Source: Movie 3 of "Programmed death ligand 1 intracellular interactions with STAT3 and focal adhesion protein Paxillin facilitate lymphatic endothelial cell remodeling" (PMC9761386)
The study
The authors ask whether a three-residue motif (TSS) in the cytoplasmic tail of PD-L1 plays a part in the behaviour of lymphatic endothelial cells. They use the mouse line SVEC4-10, stably expressing GFP-tagged wild-type PD-L1 or a version with the motif changed to AAA, with or without inflammatory cytokines.

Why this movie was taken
It belongs to a set of eight covering both cell types under vehicle, IFNα, TNFα or both. Movies 3 and 4 are the IFNα pair; from the order in the text this one is probably the wild-type PD-L1 cells, but no label confirms it. A confluent monolayer was scratched with a pipette tip and put in medium with the cytokine and SiR-actin, a live F-actin probe (100 nM). Single greyscale panel: brightness is the probe signal (Cy5 channel, 10× objective); the dark vertical band is the scratch. One image every 10 min; no printed clock or scale bar, and the delay between scratching and the first frame is uncertain.

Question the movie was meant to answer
How do the cells and their F-actin behave around a scratch over time in the presence of IFNα?

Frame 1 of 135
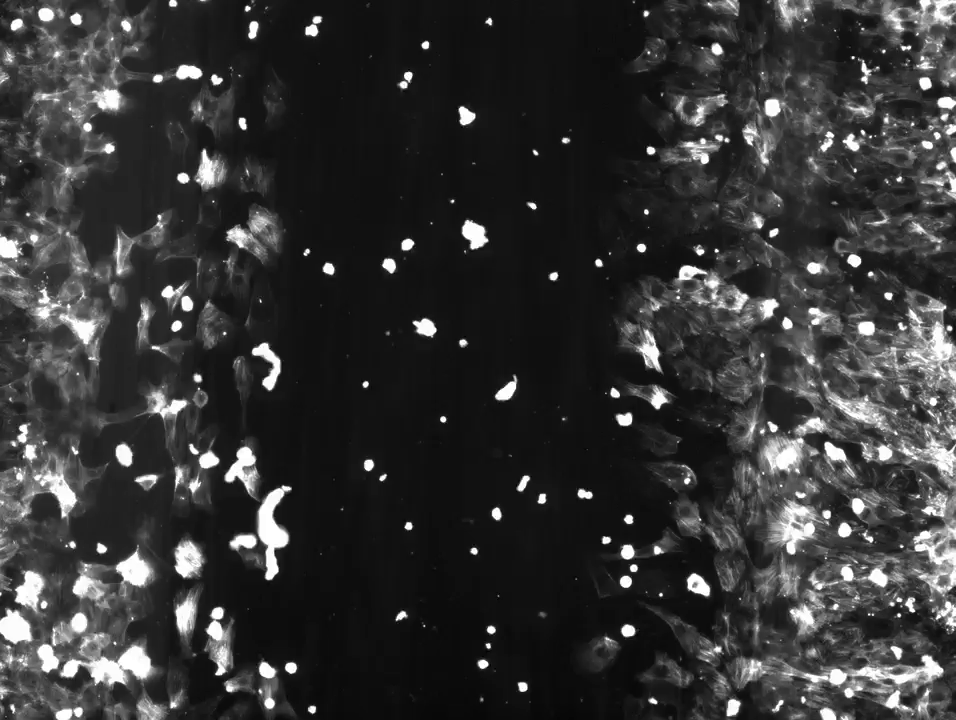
These are SVEC4-10 lymphatic endothelial cells, probably carrying GFP-tagged wild-type PD-L1, whose monolayer has been cut to see how they move and remodel actin under IFNα. In endothelium generally, losing neighbours frees a cell's edge: branched actin pushes out a lamellipodium, adhesions grip the substrate, and myosin pulling on stress fibres draws the body forward while junctions pass tension to the cells behind. IFNα signals through JAK–STAT to change transcription, usually over hours, and often slows proliferation. PD-L1's short tail might link to this machinery; the movie tests the outcome, since SiR-actin reports only F-actin, not PD-L1.

The wound is open and no cells have spread across its centre. On the right, the sheet is largely continuous and rich in parallel stress fibres, many running toward the gap, so its cells are adherent and contractile. A few margin cells are already tapered or spread toward the wound, which may be early migration or simply damage left by the tip. The left margin is more broken, with scattered spread cells separated from the denser sheet by bare patches. The intensely bright, compact bodies, including those in the gap, are probably rounded, dying or torn-off cells; a still frame cannot say which remain alive.

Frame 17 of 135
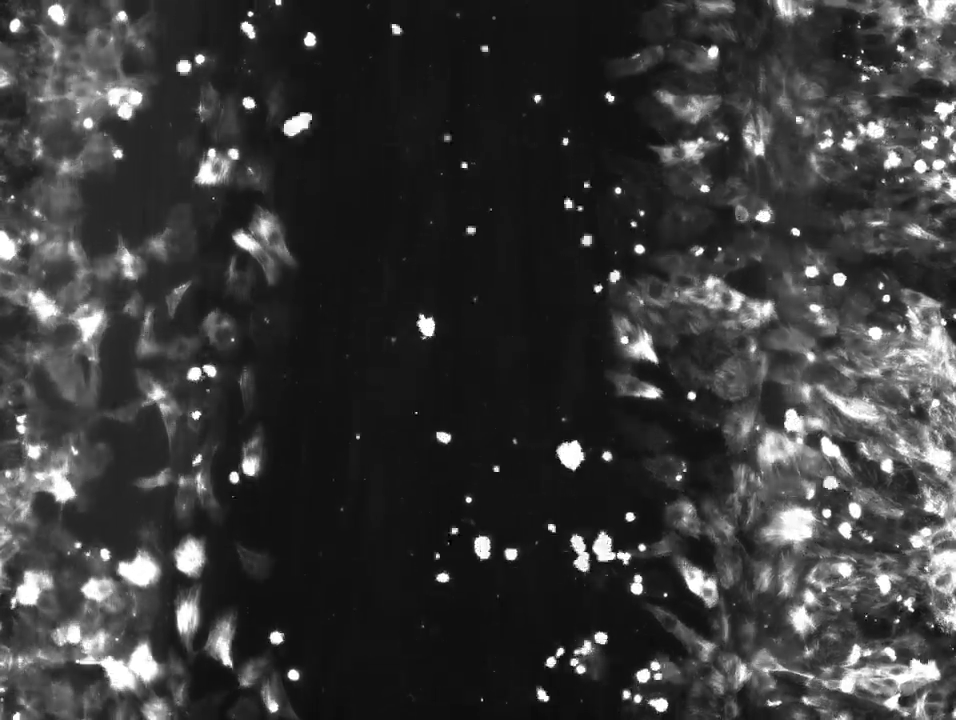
The endothelium is already creeping into the wound, slowly and through single cells: the gap has narrowed by only about 4% of its starting width, but this is close to the average pace of the steps one would expect from crawling edge cells, so there is no clear standstill. Every fifth image or so is a stored repeat, so about 2 h 10 min has passed. Near the top of the right margin a cell has elongated into the gap, and on the left an actin-rich cell has extended a tapered process wound-ward. Most neighbours hold position, probably because adhesions and contractile stress fibres still anchor them. The fibres look less crisp, but image softening makes that poor evidence of disassembly.

Not every round body is dying. Low on the right margin, one became a perfect sphere within 20 min, lengthened and notched about an hour after the start, and is now spreading as two joined lobes: most likely mitotic rounding followed by cytokinesis, with cortical F-actin giving the brightness.

Most compact bodies in the gap are loose: they change position between frames far faster than endothelial cells crawl, and the curved strips by the left margin were gone by the next image. They are probably torn-off cells and fragments carried by medium; one central clump is holding its position for now. Their movement is not wound closure. Without the vehicle movie, the slow pace cannot be attributed to IFNα.

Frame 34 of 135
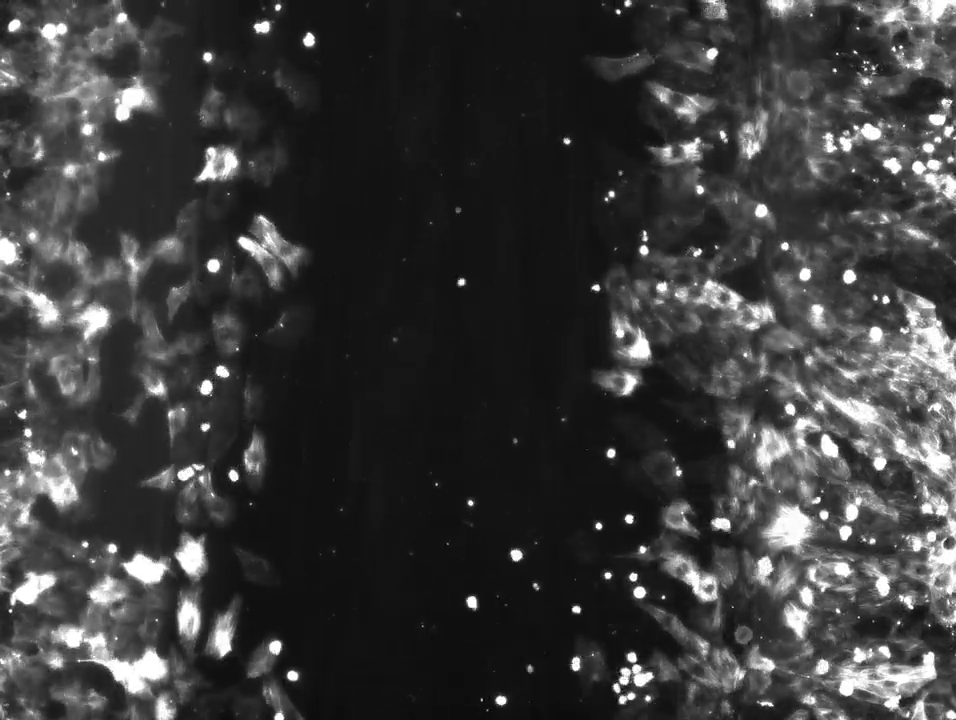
About 4.5 h in, the endothelium is still entering the wound through individual edge cells rather than as a sheet. Near the top of the right margin, the elongated cell has slid further into the gap. Lower down, a tapered margin cell has pushed a broad, faint front wound-ward while its bright F-actin gathers around the body and rear. That suggests front–rear polarity, probably with Arp2/3-driven protrusion ahead and myosin contraction behind. On the left, faint, flat cells have spread beyond the bright ones, and an actin-rich cell has fanned out into the gap; thin lamellae carry little F-actin, so the true edge may be underestimated. Advance is still within about a cell length, and fibre-rich cells behind largely hold place.

The cells also divide. The two lobes low on the right margin have flattened into two joined cells, each with its own dark nucleus, which confirms that the early sphere was mitotic. Deeper in the lower right sheet, a faint cell has just pulled in its edges and become a ball with a ring of cortical F-actin, probably entering mitosis.

The central clump left within about 30 min, and other large clumps drifted away together, clearing the gap without closing it.

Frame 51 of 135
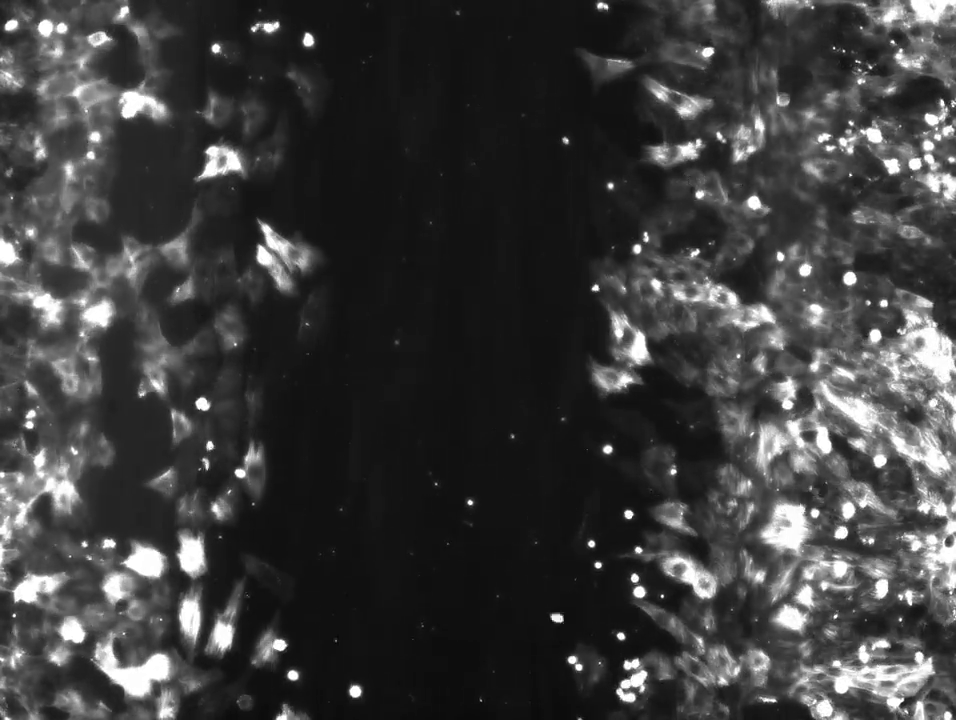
About 6 h 40 min in, the endothelium is still advancing through individual edge cells, each moving only a fraction of a cell length in just over two hours. The actin-rich cell on the left margin has shifted bodily into the gap: its front advanced while its tail pulled in, so it is completing protrusion–retraction cycles rather than just spreading. At the top of the right margin, the elongated cell has fanned into a triangle with its rear drawn up, and cells below it have stretched wound-ward. Fibre-rich cells behind mostly hold position, so pull is not visibly passing deep into the sheet.

Division continues inside the sheet. Behind the right margin a faint, flat cell contracted into a bright ball within 10–20 min, leaving a dark vacated footprint, and about 50 min after it began to contract it split into two small cells that are now flattening apart.

Behind the left margin, cells have retracted processes, and smooth, concave edges now frame the bare patches, with new dark openings nearby. Such arcs suggest contractile actomyosin strung between adhesions, probably pulling poorly joined cells apart, although very thin cells with little F-actin, or a neighbour that has rounded up, could also leave what looks like an opening. Whether IFNα loosens junctions here needs the vehicle movie.

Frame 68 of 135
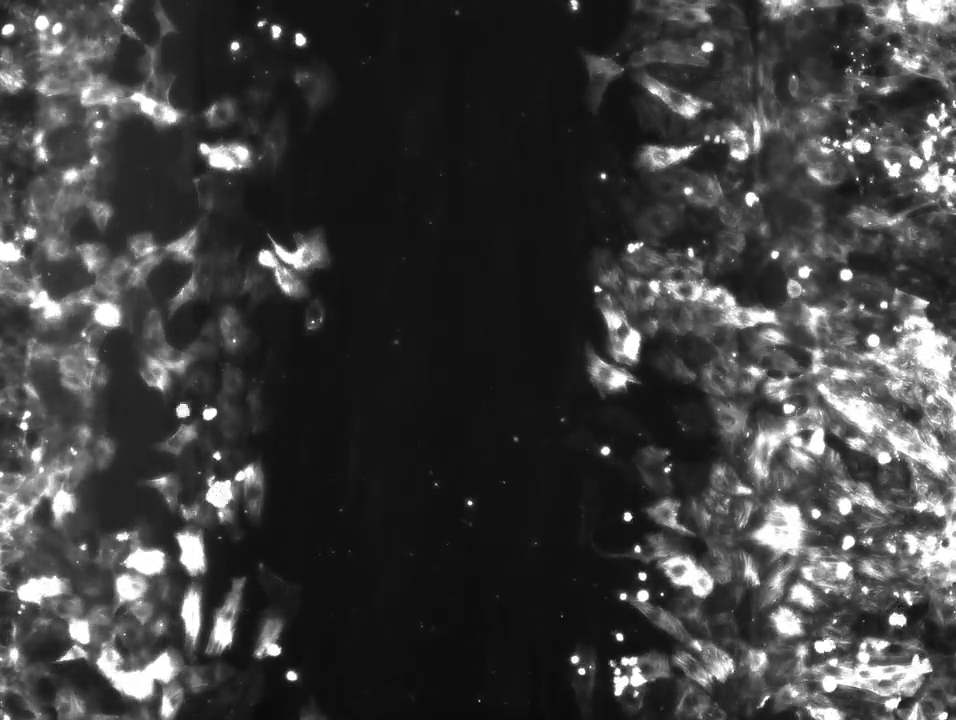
At about 9 h, the endothelium is still narrowing the wound slowly, at much the same pace as before, while protrusion at some edges is matched by retraction at others. The bright left-margin structure has opened into a V with two lobes fanning outward from a compact rear, and its front gained about as much ground as in the previous interval. Either one cell has competing fronts or two adjoining cells are separating; the long-standing slit makes two plausible.

Several cells are rounding for division. Near the top of the left margin, a faint flat cell drew into a bright ball, pinched in two about 50 min later, and its two faint daughters are now spreading apart. Just below the V, another flat cell collapsed within 10 min into a small ball ringed with F-actin, and one inside the right sheet did so over half an hour ago; both look like mitotic rounding, though loss of adhesion can round a cell in a similar way [PMC10165398].

Right-margin cells have broader fronts and tapered rears, and a very thin cell shows a curved actin edge toward the gap, suggesting tension between adhesions. Parallel fibres persist behind them, so the sheet remains anchored and contractile. Left-side bare patches persist, with little sign of cells resealing them. The new bright clump near that margin drifted in, so it is not local actin assembly.

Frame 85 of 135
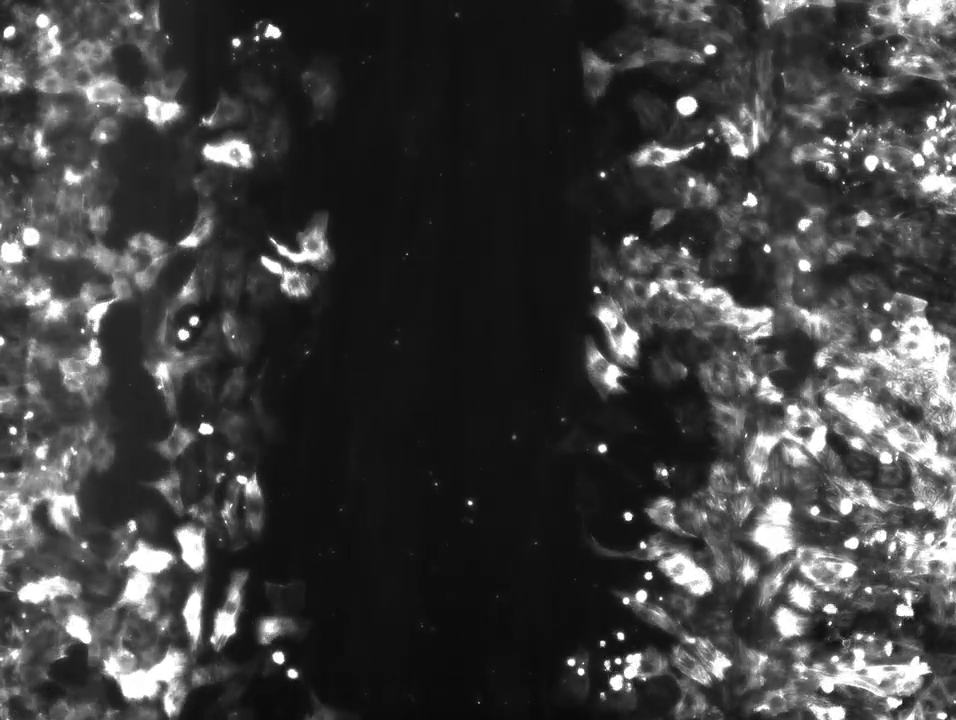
By about 11 h 20 min the endothelium combines slow closure with repeated cell division. Behind the upper right margin, a long actin-rich cell became a bright sphere within 10 min and is still round; mitosis and detachment or death both fit, since no daughters have appeared. The small ball below the left-margin V did divide: about 80 min after rounding it stretched out, its bright actin specks dispersed, and two faint, flat patches are now moving apart, one up against the V and one farther along the margin. Inside the right sheet, the cell that rounded earlier has split into two cells that stayed joined by a narrow bridge as they spread. A spread cell in the right margin's bay has also rounded into an actin-ringed ball and is just beginning to lengthen.

Cohesion remains patchy. A dark opening formed inside the fibre-rich right sheet, mostly in a single 10-min step, as a bright bordering cell drew back sharply; it has since begun to narrow. Thin processes bridging the upper-left gaps withdrew, probably because contraction exceeded weak junctions or adhesions. The V's shared base has split, so two cells pulling apart now seems likelier, and its front has slowed. Low on the left margin, an elongated cell has shortened and fanned wound-ward. The wound as a whole has still narrowed, by about as much as in earlier intervals. Whether IFNα contributes remains unresolved.

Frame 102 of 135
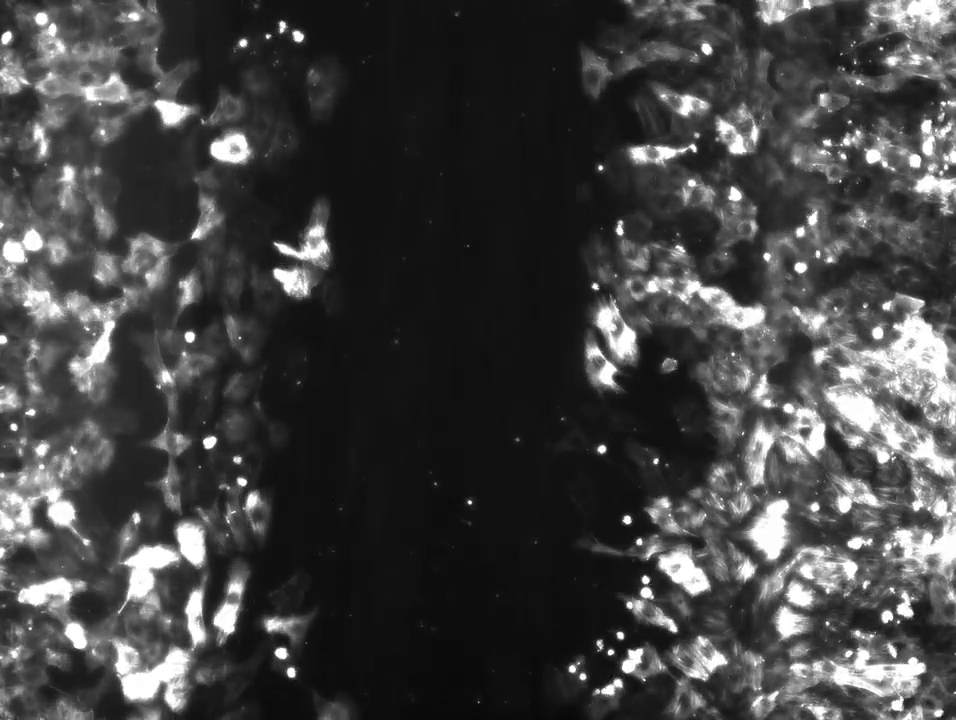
At about 13 h 30 min the endothelium is still dividing and exchanging neighbours while the wound narrows slowly. The sphere behind the upper right margin was mitotic: about an hour after rounding it cleaved into two lobes, and each lobe then showed its own dark nucleus as the pair flattened side by side. The two daughters below the V are now clearly separate, thin cells, and the bay's earlier ball has also become two faint cells that are spreading. Another faint cell in the bay rounded within 10 min, stayed a bright ball for the best part of an hour and is only now changing shape.

Left of the wound, tension is reshaping weakly joined cells. Those between the long bare patch and the gap have thinned into a chain of star-shaped bodies linked by narrow strands with concave edges, probably actomyosin arcs between the remaining adhesions. Beside that patch, an opening tore in one 10-min step, then largely closed over about two hours as neighbouring cells moved in, so local resealing does occur. Lower in the left sheet a second, round opening widened abruptly and persists. A nearby compact cell keeps a thin tail.

The V's cells shortened and narrowed without advancing; low on that margin, another extended slightly wound-ward.

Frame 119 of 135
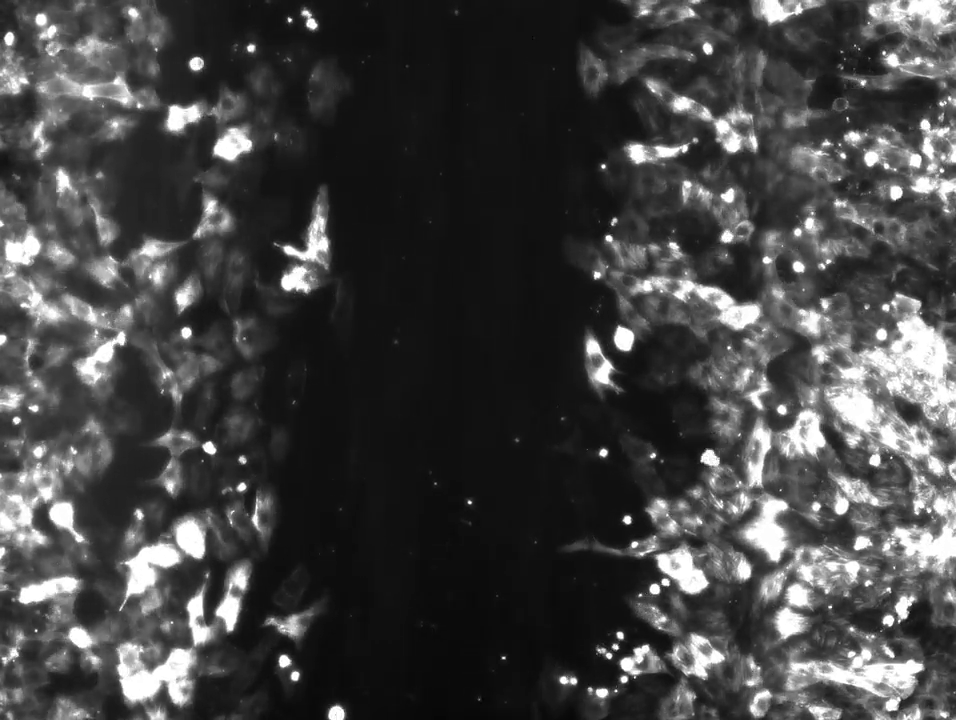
At about 15 h 50 min the endothelium is still adding cells by division while edge cells inch into the wound. Low on the right margin, an elongated cell rounded within 10 min, lengthened and pinched about an hour later, and has flattened into two adjoining lobes, so this was most likely a division. The round cell in the bay did not detach: it flattened back into faint, thin cytoplasm, probably two daughters, which has spread across part of the bay.

Other rounded cells behave differently. Beside the bay, one of the paired actin-rich cells rounded within 10 min but has stayed compact for 80 min, while its partner remains spread; its fate is open. In the upper right sheet, two neighbours rounded in turn, opening a hole between them; the first has kept its actin-ringed shape for over two hours without splitting, longer than the dividing cells took, so arrest or weak adhesion is possible there.

Protrusion continues locally: a faint, flat front has spread wound-ward above the pair, and the slender process lower down has lengthened. The V's upper cell has narrowed along the margin rather than crossing it. Left of the wound, cells have partly narrowed the long bare patch, another sign of limited resealing. A bright clump that later appeared in the bay drifts, so it is probably debris.

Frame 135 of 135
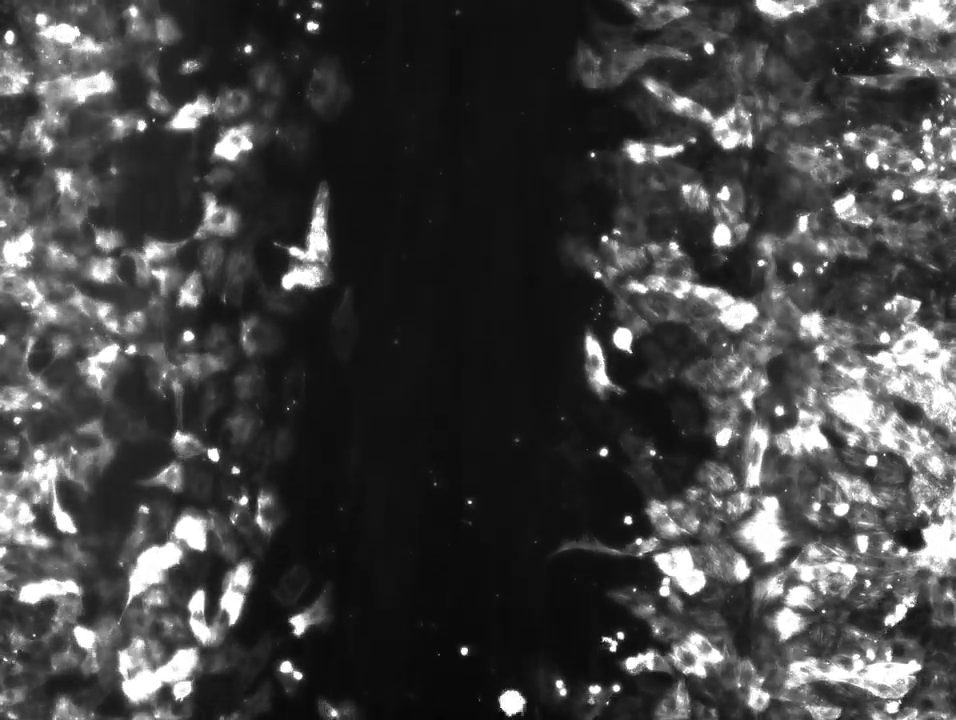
At about 18 h, the endothelium ends the movie with its wound open but narrowed by about a fifth. Its cells still protrude, pull, divide and partly reseal gaps, without coordinated sheet advance. Low on the left margin, the fanned cell drew in its tail while its front gained little; opposite, the slender process lengthened only slightly. The upper daughter of the cell that divided below the V has become a clear, thin spindle bordering the gap, so a division at the margin has supplied a front cell.

In the upper right sheet a faint cell rounded within 10 min, leaving a dark footprint, and about 50 min later resolved into two small cells moving apart and refilling it. The pair formed low on the right margin has also drawn apart into two flat cells.

Local resealing looks more convincing: within the right sheet, faint cells now cover most of a sharp-edged opening, probably by lamellipodial crawling, and the long left patch narrowed further. Yet a dark opening appeared within 30 min beside a bright cell farther right, and a strand across the left patches withdrew, so contraction still outpaces cohesion in places.

The round cell by the right bay remains compact after 3.5 h, against roughly 1–1.5 h for cells seen to divide, making ordinary mitosis less likely than arrest, dying or weak adhesion. This movie alone cannot assign the slow closure to IFNα; the vehicle and AAA movies are needed.

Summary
Endothelial cells close a scratch when edge cells protrude, grip and pull while junctions carry the sheet along. Here single cells did most of the work. About one stored image in five is a repeat, so the 135 frames hold 109 distinct images, about 18 h. Loose cells and fragments washed out of the gap in the first hours. From the start the margins crept inward at a slow, roughly steady pace, with no clear lag and no later stop. Up to about 6 h 40 min individual cells elongated, polarised and drew in their tails as they entered the gap, while fibre-rich cells behind stayed largely anchored. Throughout, cells rounded, cleaved and re-spread as two. From about 6 h, weakly joined cells left of the wound were drawn into star shapes with concave edges, probably by actomyosin tension, and openings appeared inside both sheets; several later narrowed or closed. At 18 h the wound remained open, narrowed by about a fifth (17–25% depending on where the faint edge is drawn). PD-L1 and signalling were not visible.

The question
The movie answers partly. With IFNα, these cells, probably expressing wild-type PD-L1, survived, divided, reshaped and moved, but closed little of the scratch (frames 1, 34, 68, 135). Advance came from individual polarised cells (34, 51) and continued through the later protrusion–retraction (68–135). F-actin remained in parallel fibres behind the right margin and gathered around the bodies and rears of some edge cells, while flat fronts were faint. The sheets brightened by about a quarter to a third, which may partly reflect probe loading and does not prove actin assembly. In the paper's Movie 1, probably the same line under vehicle, spread cells narrowed a smaller wound by 30–50%, and their margins moved somewhat farther in absolute terms, so any slowing by IFNα would be modest. In Movies 2 and 4, probably the AAA cells, more compact cells moved little. That fits this being the wild-type line and fits a role for TSS in motility, but the movies are unlabelled, each shows one field, and the starting wounds differ, so neither effect is established here.

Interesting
First, cells kept dividing under IFNα. By eye, at least nine cells rounded with bright cortical F-actin, cleaved or lengthened about 50–100 min later and gave two cells (for example frames 1–34, 42–55, 55–72, 68–90, 80–96, 103–130 and 124–135). One daughter became a thin cell at the wound edge (85–135). I am confident of division where two bodies or nuclei separate; a live DNA marker would confirm it. A few cells stayed round for 2–3.5 h without splitting, and these could be arrested, dying or poorly attached. Counting divisions against vehicle would test whether IFNα slows the cycle.

Second, openings appeared in a single 10-min step but narrowed over hours. The right-sheet opening formed around frame 73 as a bordering cell drew back, lost about half its area by frame 102 and was nearly covered by 135. Some openings are footprints vacated by a rounding cell (frames 43, 64, 124), so they need not mean torn junctions; Movie 1 shows one too. Labelled VE-cadherin plus a membrane dye, with low-dose myosin inhibition, would separate junction failure from mitotic rounding.

Third, very bright cells persisted beside faint ones, including faint cells at the front (frames 34, 135). They may differ in contractile actin, PD-L1 level or probe uptake. The difference is clear, its cause uncertain. GFP imaging with phalloidin staining of the same cells would help. SiR-actin derives from an actin stabiliser, and at 500 nM it slowed wound closure by HeLa cells [PMC12684325]; 100 nM was used here, so probe-free controls should check whether it slowed migration.

